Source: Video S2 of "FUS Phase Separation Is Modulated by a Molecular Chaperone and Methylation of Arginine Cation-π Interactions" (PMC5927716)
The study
The authors purify full-length human FUS from Sf9 insect cells and test how arginine methylation, sequence changes and binding partners affect its phase behaviour, in the test tube and in cells.

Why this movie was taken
It films FUS from Sf9 cells grown with AdOx, an arginine methyltransferase inhibitor, giving hypomethylated (HYPO) FUS; a companion movie shows normally methylated (ADMA) FUS. There are no cells in the field, only protein assemblies in solution, imaged by structured illumination microscopy to follow individual droplet collisions. The signal is presumably the EmGFP tag on FUS; the colours (blue, green, yellow, white) look like an intensity scale, dim to bright, though the paper does not say so. Single panel. The printed clock reads 00:00 s in the first frame and 00:23 s in the last, probably minutes:seconds; it is unsure whether this is one continuous recording or several clips. The printed scale bar is 3 µm (the caption says 2 µm).

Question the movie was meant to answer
How do individual hypomethylated FUS assemblies behave when they meet?

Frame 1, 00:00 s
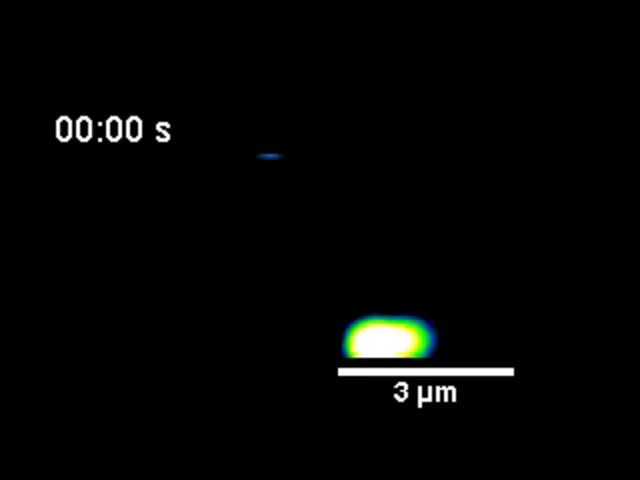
Purified FUS molecules here condense out of solution into micrometre-sized assemblies, with no cell around them. FUS has a disordered, tyrosine-rich prion-like domain and arginine-rich RGG regions around its RNA-binding domains. In work on FUS-family proteins, tyrosine–arginine contacts, including cation–π interactions, act as weak, reversible "stickers" that hold the dense phase together. Arginine methylation weakens these contacts, so the AdOx-derived, hypomethylated protein should bind itself more strongly.

Collisions test what that does to the material. If molecules exchange partners quickly, surface tension should merge two touching droplets and round them up; if contacts are long-lived, the assemblies should stick but keep their outlines, or fuse only slowly.

At the start, two assemblies lie about 3 µm apart and have not met. One is rich in FUS, about 1.6 µm across, with a densely labelled core off-centre within an elongated body. Its slightly dipped upper contour could mean two units already joined, but the field edge cuts it off, so I cannot judge its full shape. The other is a faint sliver at the opposite edge, probably a small, out-of-focus or partly cropped assembly. The solution between them shows no signal at this display threshold, so nothing yet reveals how fluid they are.

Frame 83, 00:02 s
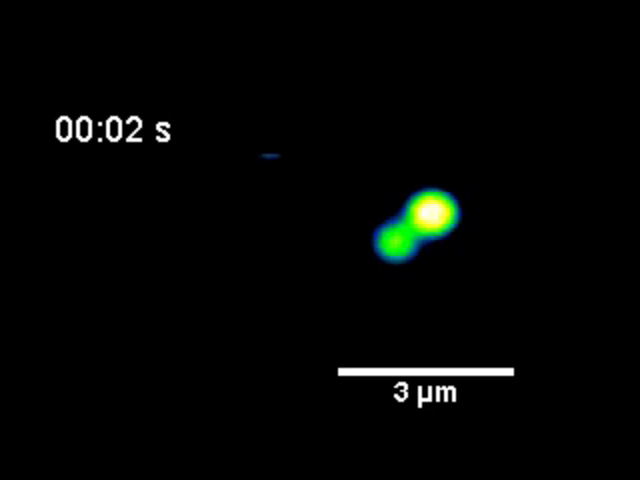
The hypomethylated FUS assembly behaves as two droplets stuck together, with no visible coalescence. Once the whole body drifts into view, two rounded units, each just under 1 µm wide, are joined by a narrow waist. They tumble as one; in side-on views their centres lie about 0.8–0.9 µm apart, and the waist is still there at 2 s. This supports the earlier guess of two joined units; the "off-centre core" was probably their overlapping signal.

At 1 s the pair dims almost to nothing, and at 2 s it becomes one very bright disc about 1.2 µm wide for roughly a third of a second. Defocus and end-on stacking explain these looks better than dissolution and fusion, because both units reappear each time. Drift and rotation over about a second fit Brownian motion.

Surface tension should widen the neck, and in other work uncrowded liquid FUS droplets merge in about 0.2 s per µm of radius [PMC6406554]. The neck's persistence therefore suggests a viscous or gel-like material, probably with long-lived tyrosine–arginine contacts bridging the interface. Two seconds cannot exclude slow fusion, and their first contact was not filmed.

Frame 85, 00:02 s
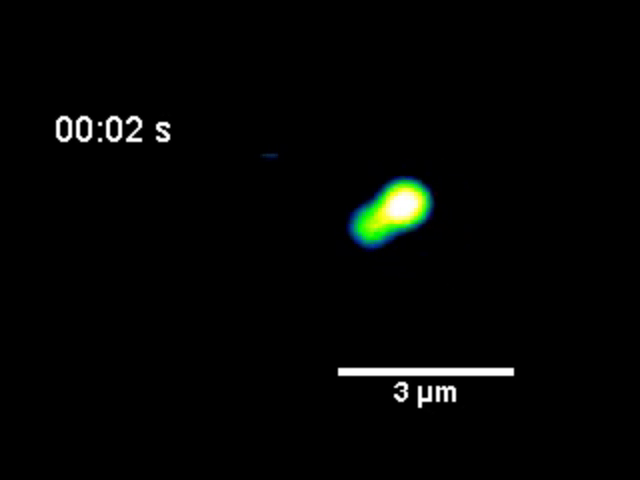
The two hypomethylated FUS droplets still travel as one joined body, and the contact between them holds as they move. Within the same clock second the pair shifts by about half a micrometre and turns only slightly, which is plausible for thermal motion of particles this size.

The bridge now looks wider and richer in FUS, and the units' centres seem slightly closer, at roughly 0.7 µm. Slow neck growth could produce this if FUS molecules were rearranging across the interface. However, the larger droplet also brightens, the pair's full length hardly changes, and the two lobes remain distinct. A return toward focus, or a small tilt bringing the lobes into overlap, therefore explains the change more simply.

Fusion is not established, and the pair has not rounded up. A lasting neck increase and steady shortening would show real relaxation; a narrow waist returning would favour tilt or focus.

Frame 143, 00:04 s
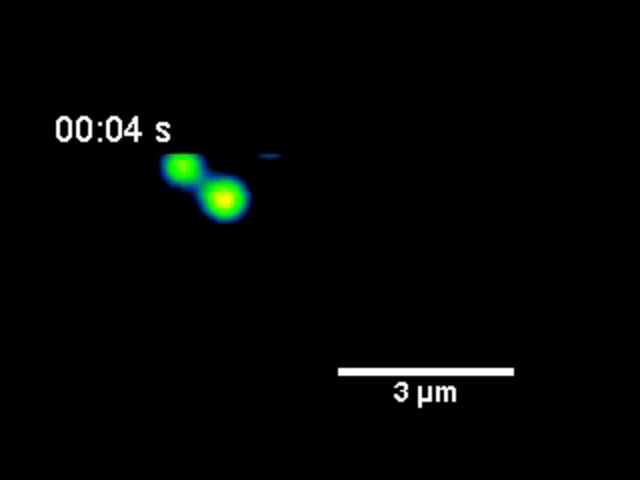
The two hypomethylated FUS droplets remain attached but have not merged. Their narrow waist has returned and their centres again lie about 0.9 µm apart. Surface tension widens a liquid neck and does not normally thin it again, so the earlier broad, FUS-rich bridge was most likely tilt or focus, not the start of fusion. The two units also dim and recover in turn, as expected if the pair rocks through the focal plane.

The pair travels about 3 µm while rotating, yet the contact holds. Thermal motion, perhaps with some fluid flow, therefore does not pull it apart. Adhesion without visible rounding over about 4 s fits a very viscous or gel-like interior, probably with slowly exchanging tyrosine–arginine contacts across the interface; the frames do not show the bonds themselves.

At 4 s a much smaller FUS particle, about 0.3 µm wide, briefly abuts one droplet of the pair and is gone almost at once. If they truly touched, no lasting bond formed; it may have passed at another depth. A third FUS assembly, about 1 µm wide, also briefly entered the field and left without touching the pair.

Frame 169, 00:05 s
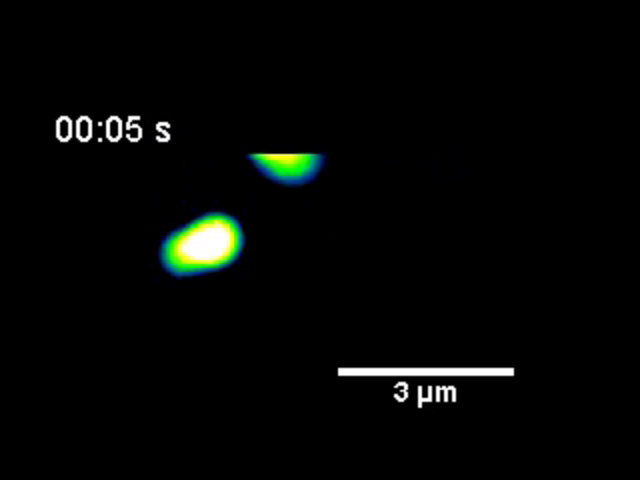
The FUS pair most likely tips end-on and swings back rather than coalescing. Its two lobes give way to a single round profile about 1.1 µm across, which brightens strongly, as expected if both droplets stack along the viewing axis. Full fusion would give a similar diameter, but surface tension would then keep the droplet round. Instead the body lengthens again, to a pear shape about 1.5 µm long within the same clock second. The waist is still hidden, so partial neck growth remains possible until a side-on view returns. This reading assumes the same pair was followed throughout, which the abrupt loss of one lobe leaves slightly uncertain.

A FUS particle about 0.3 µm wide briefly appears against the larger droplet, then lies apart from it. It may have passed at another depth, or touched without a lasting bond, so not every close approach leads to adhesion. Another, larger assembly enters nearby but remains separate from the pair at the end.

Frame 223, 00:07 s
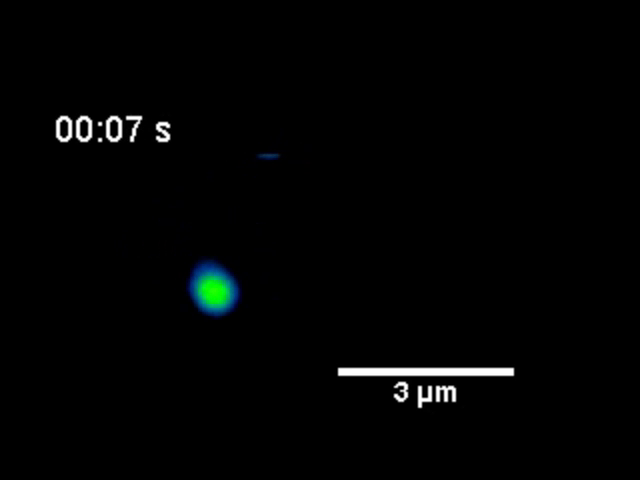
The FUS pair passes the test left open in the last note. When it swings side-on at about 5 s, two round lobes and a clear waist reappear, with centres roughly 0.8 µm apart, so the pear shape was tilt rather than neck growth or fusion. The slightly smaller spacing could also be residual tilt. Hypomethylated FUS has therefore held this junction for over 5 s without visible rounding, which fits slow rearrangement of its sticker contacts.

The pair then tumbles again and shrinks to a dim, nearly round profile about 0.9 µm across. Coalescence should conserve FUS and give a larger, bright droplet, so the second lobe has more likely left the focal plane. A faint bulge that changes side suggests that lobe is still attached, though separation cannot be excluded.

The neighbouring assembly comes within about 0.65 µm and leaves again, so this interval still contains no new collision.

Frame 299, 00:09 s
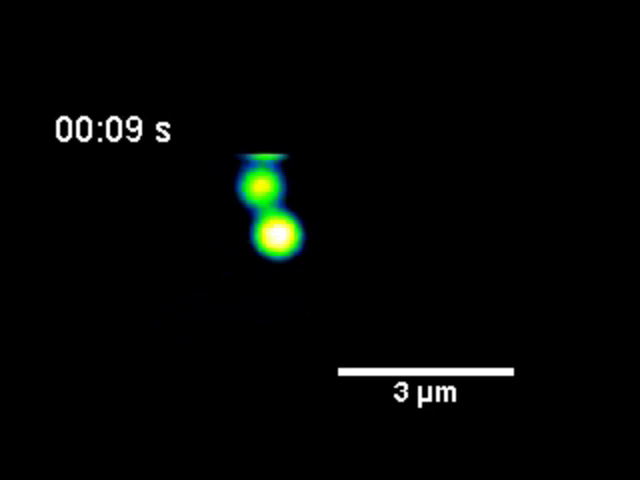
The FUS pair remains joined but unfused, which settles the separation left open in the last note. The second lobe reappears within the same clock second, first across a broad, FUS-rich bridge and then across a narrow waist. As before, a neck that thins again points to tilt rather than coalescence. By 8–9 s, side-on views again show centres about 0.9 µm apart, the same spacing as at 2 s. About 7 s of tumbling has therefore produced no measurable approach. If these droplets are liquid, viscosity resists surface tension for longer than that; if gelled, the sticker network may halt rounding altogether.

The pair may now be meeting a third FUS assembly. A faint sliver stayed still at the field edge while the pair wandered, so it may be surface-bound. It brightens abruptly as the smaller lobe arrives, with weak signal between them. This could be a contact, but cropping, blur or an edge effect of image reconstruction could mimic it. Adhesion needs the two to move together.

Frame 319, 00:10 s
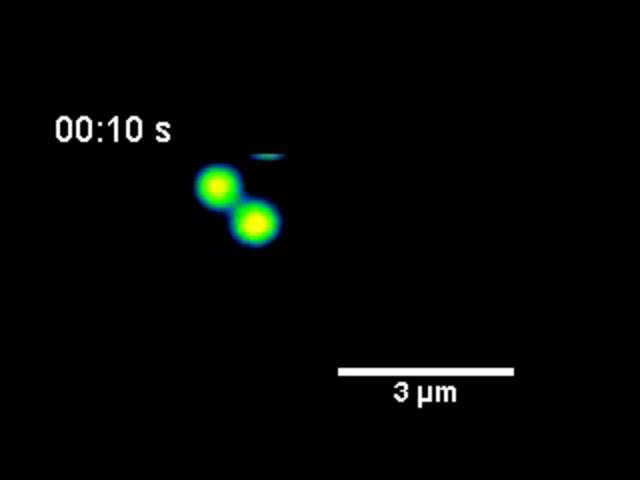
The FUS pair moves away from the third assembly at the field edge without sticking to it. A dark gap opens while that assembly stays almost in place, and the pair drifts off and turns by roughly 25–30°. A faint link returns when the smaller lobe swings close again, then clears. The possible contact was therefore at most a brief touch, and overlapping blur may explain it. The edge signal does not follow the pair, so it is probably a separate FUS assembly rather than the pair's ghost.

The pair's own junction holds. Its neck briefly looks broad, then narrow again, and the centres end about 0.9 µm apart, unchanged since 2 s. With about 8 s and no rounding, slow or arrested rearrangement remains the best reading. If the edge assembly was touched, firm adhesion is not automatic; enough sticker contacts may need longer or closer apposition to form.

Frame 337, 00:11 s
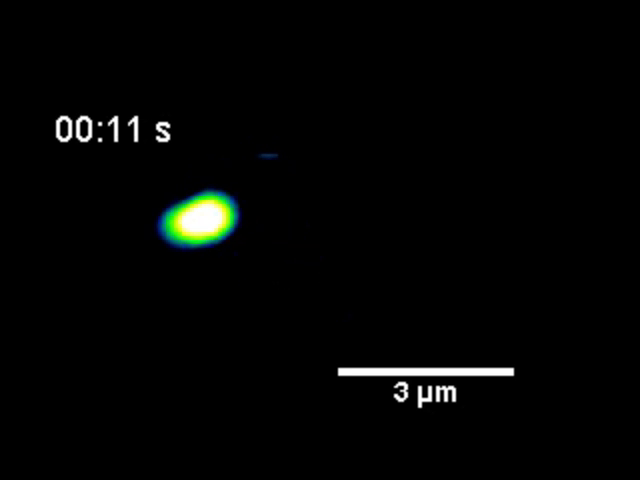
The FUS pair most likely tips end-on again and starts to swing back, rather than fusing. Side-on at first, its centres sit about 0.9 µm apart across a narrow waist. One lobe then dims as the profile shortens, and the pair becomes a single, much brighter disc about 1.1 µm wide, as expected when two FUS-rich droplets stack along the viewing axis.

Size alone cannot decide this, because merging two such droplets would give a sphere of nearly the same diameter. What argues against merging is that, within about a second, the body lengthens again to roughly 1.5 µm, with a slight dip on one side. Surface tension would keep a fused liquid droplet round. The waist is not yet resolved, so partial neck growth remains open until a clear side-on view returns.

The repeated recovery of an elongated shape fits a persistent junction between droplets whose sticker contacts rearrange slowly. The edge assembly only fades, so no new collision occurs.

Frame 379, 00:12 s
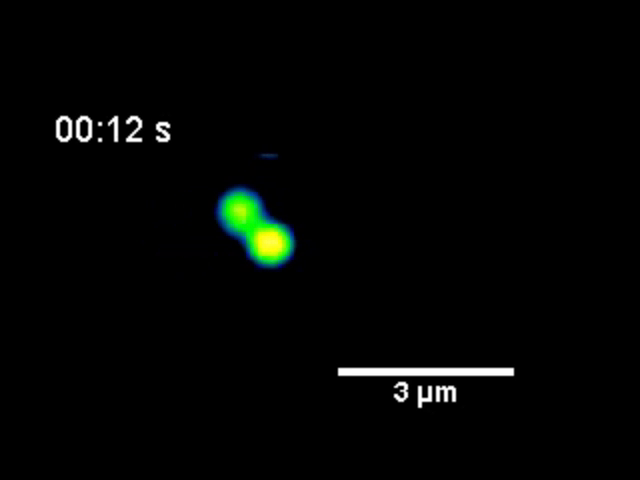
The FUS pair is still two droplets, which answers the question left open in the last note: it had tipped end-on and had not fused. Within the same clock second, two round lobes reappear across a narrow waist, with centres about 0.9 µm apart, so the bright compact profile came from overlap.

The body then swings through roughly 100° by 12 s without losing the junction. That is fast but plausible for Brownian rotation of a micrometre-sized pair in watery buffer, perhaps helped by flow. In the last view the centres look about 0.75 µm apart and the neck is broader; given earlier reversals, tilt is likelier than late coalescence.

With about 10 s and no lasting rounding of droplets this size, the ratio of viscosity to surface tension, if they are liquid, is probably above 10–20 s per µm. A gelled sticker network could equally hold this shape; the movie cannot separate the two. No new collision occurs.

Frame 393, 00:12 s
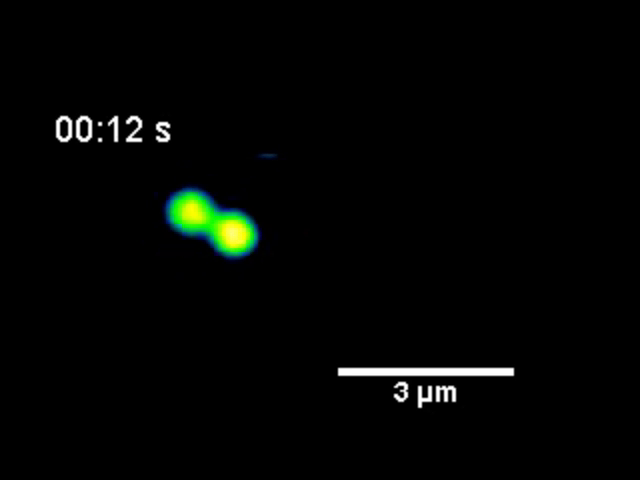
The two FUS droplets stay joined and unfused, and the late coalescence I considered unlikely at 12 s now looks less likely still. Within the same clock second the pair swings fully side-on. Its lobes become equally rich in FUS, the neck narrows and the centres stand nearly 0.9 µm apart. When one lobe dims again, the neck looks broad and the centres close to about 0.75 µm. Spacing, neck and lobe brightness thus change together and reversibly, as tilt predicts. The pair ends near 0.8 µm, with both lobes bright but the neck still fairly broad, so slight neck growth is not excluded.

The pair turns roughly 40° one way and then about 60° back, which fits thermal jostling better than steady flow; the junction resists both turns.

One lobe also comes so close to the assembly at the field edge that faint signal links them for an instant, then leaves it behind. Blur could bridge so small a gap, so this shows a near miss or a very brief touch, with no lasting adhesion.

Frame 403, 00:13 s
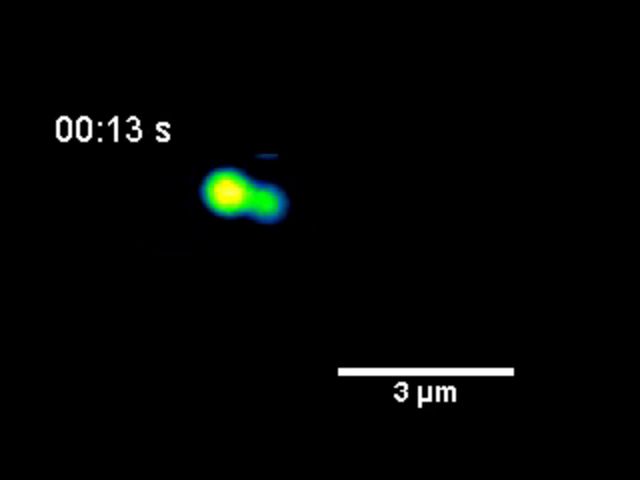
The two FUS droplets are still joined without coalescing, and the slight neck growth left open in the last note now looks unlikely. Early in this second the neck thins to a narrow, FUS-poor bridge, with the centres again about 0.9 µm apart. A neck widened by surface tension would not normally thin like this. Nor is the junction visibly stretching, because the spacing does not exceed earlier side-on values. The true contact may be small, with optical blur exaggerating its width, so relatively few sticker contacts may hold the pair together.

The smaller-looking lobe then dims, the bridge appears broader and the centres close to about 0.65–0.7 µm. As before, this coupled change fits that lobe tilting out of focus better than FUS flowing into its partner. With about 11 s of tumbling and no lasting rounding, very slow or arrested relaxation remains the best reading. The pair passes near the edge assembly without clear contact.

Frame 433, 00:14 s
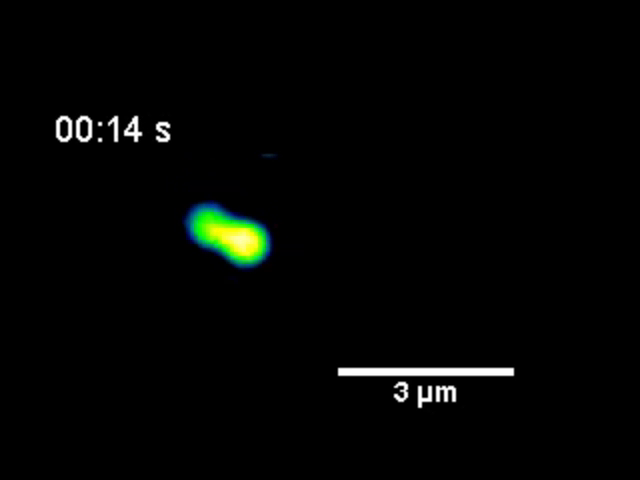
The two FUS droplets remain stuck together without fusing. They overlap into a short, bright body, then separate into two lobes with a narrow waist and centres about 0.86 µm apart, close to the spacing at 2 s. The broad neck in the last note was therefore most likely tilt.

The lobes also exchange prominence: the one that looked smaller and dimmer matches its partner side-on, then ends brighter. FUS draining between droplets would be unlikely to equalise and then reverse this contrast within about a second, whereas rocking through focus readily explains it. My earlier "larger" and "smaller" lobes are probably near-equal droplets, so little pressure difference would drive transfer between them.

The pair turns roughly 30° and swings partly back as a unit without coming apart, although the two round droplets could also roll slightly on each other unseen. With about 12 s and no lasting rounding, relaxation remains very slow or arrested. The final broad bridge and spacing near 0.75 µm again suggest tilt, pending another side-on view. The edge assembly is left behind without visible adhesion.

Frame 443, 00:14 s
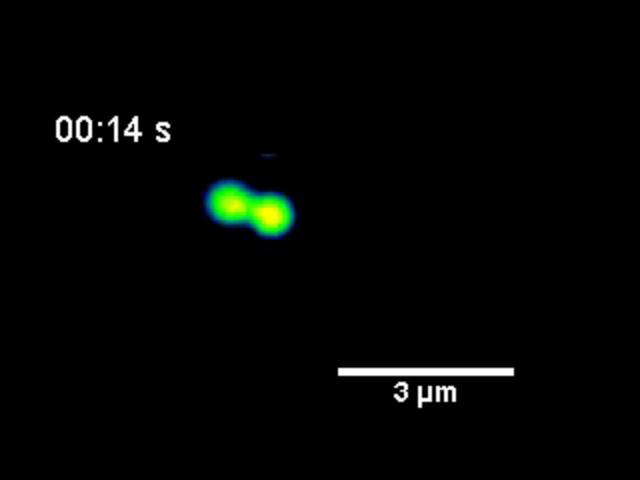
The two FUS droplets remain joined but unfused, and the side-on view awaited in the last note confirms that its broad bridge was tilt. Within the same clock second the overlapping signal resolves into two round lobes with a thin, FUS-poor neck and centres about 0.88 µm apart, matching the spacing at 2 s. The centres then draw in to about 0.7 µm and the bridge brightens, but the body's overall length shrinks less, so this is again most simply tilt, with slight neck growth not excluded.

Side-on, each lobe looks nearly spherical although the pair does not round up. Perhaps each droplet was fluid enough to become round before they met, then stiffened as sticker contacts became longer-lived; a very viscous liquid, or blur smoothing the outlines, could also explain it.

The pair drifts about 0.6 µm toward the edge assembly but stays clearly separate, so no new collision occurs.

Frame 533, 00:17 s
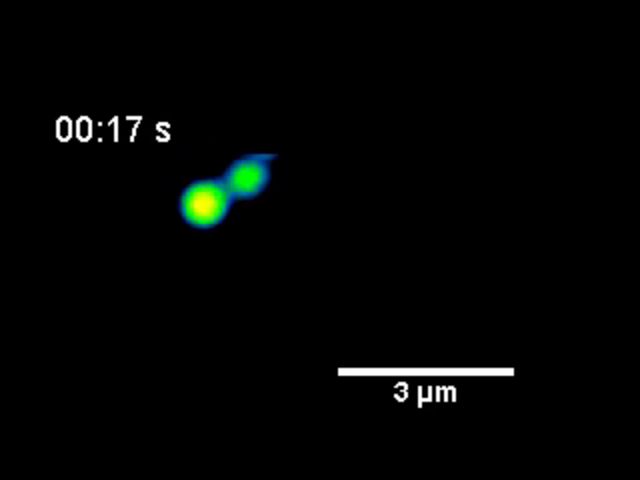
The two FUS droplets stay stuck together without coalescing, now through about 2 s of nearly continuous side-on views. As in earlier reversals, the FUS-rich neck at the start thins to a faint bridge, and the centres hold at about 0.86–0.92 µm whenever both lobes are fully visible. That matches the spacing at 2 s, so about 15 s have brought no measurable fusion. The spacing exceeds the earlier values by no more than a few hundredths of a micrometre, so the junction is not clearly stretching either. Probably a small contact patch of long-lived tyrosine–arginine bonds holds the pair as it turns through tens of degrees.

One lobe dims without the pair shortening much, as a modest tilt through a thin focal plane could produce.

At 14 s and again at 17 s a lobe overlaps the signal at the field edge. That signal brightens whenever a lobe comes near, so blur may contribute, and my identification of it as a separate assembly is less secure. The pair moves away after the first overlap, so contact remains possible but adhesion unproven. Other assemblies pass far from the pair.

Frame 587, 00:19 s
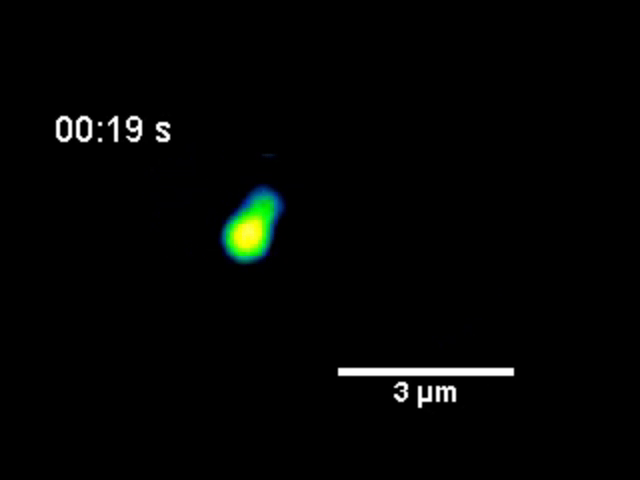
The two FUS droplets stay stuck together without coalescing, and about 16 s after the 2 s view their junction looks the same. From 17 to 18 s they lie side-on, with centres 0.85–0.93 µm apart across a thin, FUS-poor neck. The pair swings nearly 60° and then about 30° back without coming apart, as expected if many slowly exchanging sticker bonds share the load. The round, featureless droplets cannot show whether the contact is rigid or lets them roll over each other.

By 19 s the body is pear-shaped, the centres seem only about 0.6 µm apart and the brighter droplet gains signal. This happens within about a second, and every earlier shortening reversed, so tilt that overlaps the lobes is likelier than sudden fusion. A new side-on view must confirm it.

The contact left possible at 17 s produced no lasting adhesion: the pair moves away while the faint edge signal stays in place, which again favours a separate assembly brightened by nearby blur.

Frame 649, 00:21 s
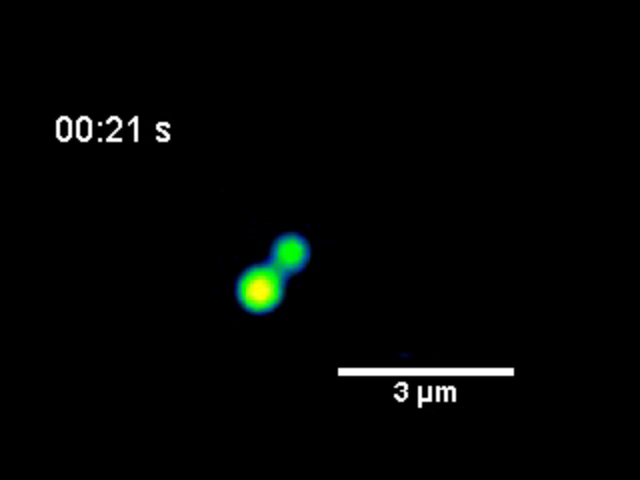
The two FUS droplets still adhere without coalescing, and the side-on view awaited in the last note confirms that its short spacing was tilt. At about 20 s they stack into one intensely bright disc, roughly 1 µm wide, that could pass for a fused droplet. Within the same clock second, two round lobes reappear across a thin, FUS-poor neck, and surface tension would not split a merged droplet back in two.

The cycle then repeats: the pair shortens to an egg shape, one lobe dims, and by 21 s it recovers. The centres again lie about 0.85 µm apart, close to the 2 s spacing, so some 19 s have brought no measurable approach. If these droplets are liquid, viscosity over surface tension is probably above 20 s per µm; an arrested sticker network fits equally well.

The stationary edge signal brightens with the stacked pair and fades as the pair leaves, so imaging spill-over may contribute, weakening my reading of it as a separate assembly. No new collision occurs.

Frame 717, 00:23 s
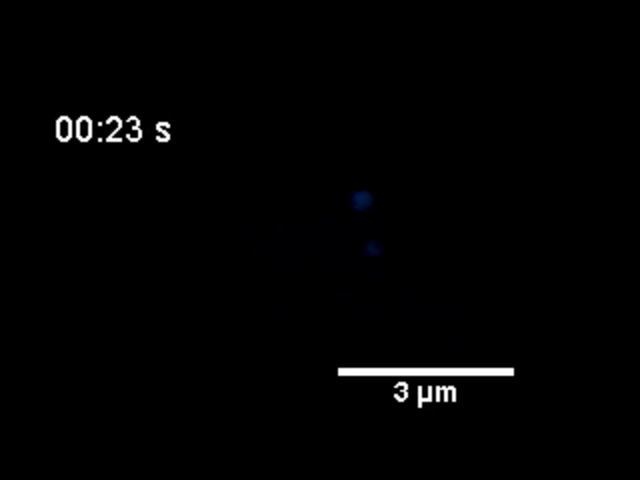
The two FUS droplets end as they began, stuck together but not coalesced. After another brief overlap into a bright capsule, at about 22 s, two round lobes return across a thin, FUS-poor neck with centres about 0.88 µm apart, so about 21 s have brought no measurable fusion. The pair rotates back and forth by tens of degrees without the junction opening.

Just before that overlap, a FUS droplet about 0.6 µm wide approaches one lobe until their outlines meet for an instant, while both are bright and probably at a similar depth. Within about 0.1 s it stands 0.4 µm away again, then dims and drifts off alone. This is the clearest encounter in the movie, a brief touch or a very near miss, and it leaves no bond.

By 23 s both lobes fade almost completely, most likely because the pair leaves the focal plane. The faint spots keep a spacing of about 0.85 µm, which argues against separation, although their bridge is too dim to see.

Hypomethylated FUS thus shows durable adhesion of an existing junction with very slow or arrested relaxation, consistent with strong tyrosine–arginine contacts. The pair's own first contact was not filmed.

